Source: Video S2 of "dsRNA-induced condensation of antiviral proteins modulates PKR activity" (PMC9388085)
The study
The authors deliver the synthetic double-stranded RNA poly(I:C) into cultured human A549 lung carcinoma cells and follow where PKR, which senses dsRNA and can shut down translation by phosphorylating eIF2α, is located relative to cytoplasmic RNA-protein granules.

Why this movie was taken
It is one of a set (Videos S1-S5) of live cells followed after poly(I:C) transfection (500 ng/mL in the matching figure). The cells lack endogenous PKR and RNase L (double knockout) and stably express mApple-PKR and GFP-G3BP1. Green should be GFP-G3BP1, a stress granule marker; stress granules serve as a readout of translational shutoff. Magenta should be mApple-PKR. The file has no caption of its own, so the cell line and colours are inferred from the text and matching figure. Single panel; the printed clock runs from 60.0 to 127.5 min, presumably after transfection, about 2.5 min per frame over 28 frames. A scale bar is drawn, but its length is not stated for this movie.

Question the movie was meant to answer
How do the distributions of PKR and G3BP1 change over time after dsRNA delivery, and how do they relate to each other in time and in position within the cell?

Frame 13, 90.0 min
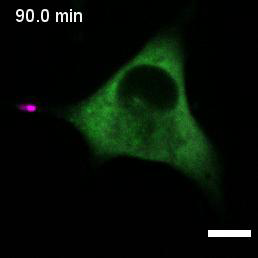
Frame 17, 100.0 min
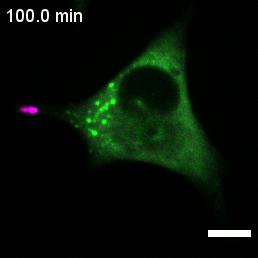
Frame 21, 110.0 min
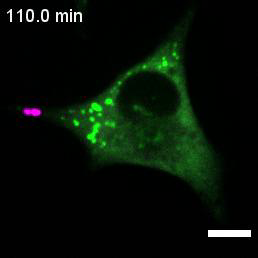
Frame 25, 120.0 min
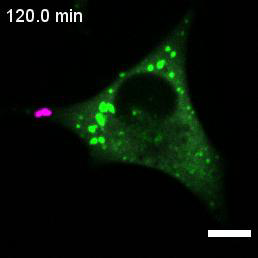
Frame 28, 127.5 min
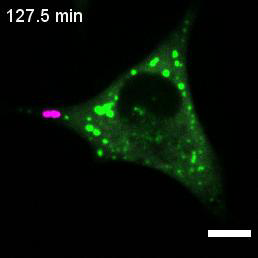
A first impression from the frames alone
G3BP1 granules start on the PKR side and take about 25 minutes to fill one cell. Seen: clear granules are present at the base of the process at 92.5 min, while the far arm stays largely smooth until about 115-117.5 min. Known: diffusion alone would cross a cell faster. Inference: phosphorylated eIF2 builds up slowly against phosphatases around a single eccentric source, so the cell may spend many minutes half shut off. Slow local condensation under uniform shutoff would look similar.

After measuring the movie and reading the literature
Stress granules spread slowly from PKR side
In one filmed cell, stress granules (a sign of halted protein synthesis) appear first beside a cluster of the virus sensor PKR and take about 25 minutes to reach the far end, while in four of five other cells with a measurable order the spread takes about 3 minutes or less.

What is untested comes first: p-eIF2α, translation and phosphatase activity are not imaged in these movies, so the mechanism proposed for the slow pace cannot be tested here.

When a cell detects double-stranded RNA, PKR phosphorylates eIF2α, translation stops and G3BP1 gathers into stress granules. Here one PKR cluster appears in a thin process at 80-82.5 min. The observation holds. Granules begin at the base of that process at 90 min, in the top arm at 102.5, the far arm at 115 and the right rim at 117.5. The near-to-far delay of about 25 min survives a second measure; the top arm's time does not, moving to 112.5. Drift, repeated frames and G3BP1 depletion do not explain the late far arm.

The focus-side start is common: 6 of 7 cells across six movies, the seventh showing no order. The slow pace is not. Of the five other ordered cells, four fill in 2.5-3 min and one, the large sm01 cell, in 12.5 min.

The source paper reports the focus-side start and spread, cites this video, proposes local phosphorylation followed by diffusion of p-eIF2α, and names separate dsRNA entry sites as the alternative. It also shows a kinase-dead PKR cell with foci but no visible granules (Fig. 4H). It says global inhibition follows 'quickly'; I found no timing of the spread in the passages and figures opened.

Why this cell is slow stays open. A flat model with one diffusion constant and no dephosphorylation predicts similar delays in the four cells modelled, against a tenfold observed difference. Adding slow focus growth and a p-eIF2α half-life of 2 min reproduces about 25 min here, and this focus does grow about fivefold. Three results count against that account. The slow sm01 cell has foci that plateau within one frame. The same half-life stops the signal reaching the far side in sm03-sm05. And the model does not separate the top and far arms, which the pixels do. In sm05 a second focus appears as granules start, which may speed its fill. Unseen entry sites, or weaker condensation in the thin far arm, may contribute.

The nearest other study finds eIF2α excluded from PKR clusters, and faster phosphorylation when clusters are broken, though p-eIF2α lines their edge. Active PKR beside, not inside, the cluster fits both.

Verdict: a real observation whose main content is already in the source paper. What remains is a tenfold variation in spread time over six cells, cause unknown.

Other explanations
1. Several dsRNA entry sites, some unseen, firing in sequence (about 20%). For: the source paper says it cannot exclude this; about 7% of cells form granules before a visible focus; in sm05 a second focus appears at 42.5 min, the frame granules start, so its fast fill may owe something to two sources; sm01 lower has two foci and sm07 gains a second later. Against: no second focus detected in sm02; start is on the focus side in 6 of 7 cells.

2. Uniform shutoff with region-dependent condensation (about 15% as the whole cause, likely a contributor). For: diffuse GFP is lower in the far arm (62-77) than at the left base (about 90-100) before onset. Against: top and rim have GFP near that of the left base but start later, and the early side follows the focus.

3. Slow pure diffusion through the thin process, no phosphatase needed (about 15%). Needs D near 0.4 µm²/s here but about 4-9 in sm03-sm05 (inference). Thickness and the neck are poorly known, so this is weakened, not excluded. Large cell size could likewise explain sm01 lower, which was not modelled.

4. Early granules starving the far arm of G3BP1 (about 5%): far-arm diffuse GFP is not depleted before onset.

5. Display, focus or drift artefact (under 3%).

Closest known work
PMC9388085 (source, opened by passages and three figures) is nearest: same cells, same focus-side start and spread, same diffusion idea. What is left: spread times per cell, which range from 2.5 to about 25 min in six cells, against the word 'quickly'.

PMC9086502 (Zappa et al., opened by passages): PKR clusters in H4 cells exclude eIF2α, p-eIF2α decorates the cluster edge, and cluster disruption speeds eIF2α phosphorylation. Same: p-eIF2α local to a cluster. Differs: argues clusters are sinks; no granule spread in the passages read.

PMC11234502 (review, opened by passages): role of foci in PKR signalling mostly uncharacterised; no spread timing there.

PMC10743859 (GADD34/CReP review; title and opening only): background.

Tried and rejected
Automatic distance-from-focus bins failed for the main movie (dim process breaks the mask, missing baselines); fixed regions used instead. A first blob count was contaminated by the scale bar and intrinsic top-arm texture. Small-spot onset of 22.5 min for sm04 coincides with the focus appearing in or beside that region and is not trusted; clear granules are at 25 min. If it were taken, sm04's delay would be 5 min. Threshold totals for sm03 include diffuse PKR; per-focus values used instead. Focus growth as the general pacemaker was narrowed after sm01 lower went against it. The diffusion model is rejected as a full account. Eight searches found no earlier report of timed granule spread within a cell beyond the source.

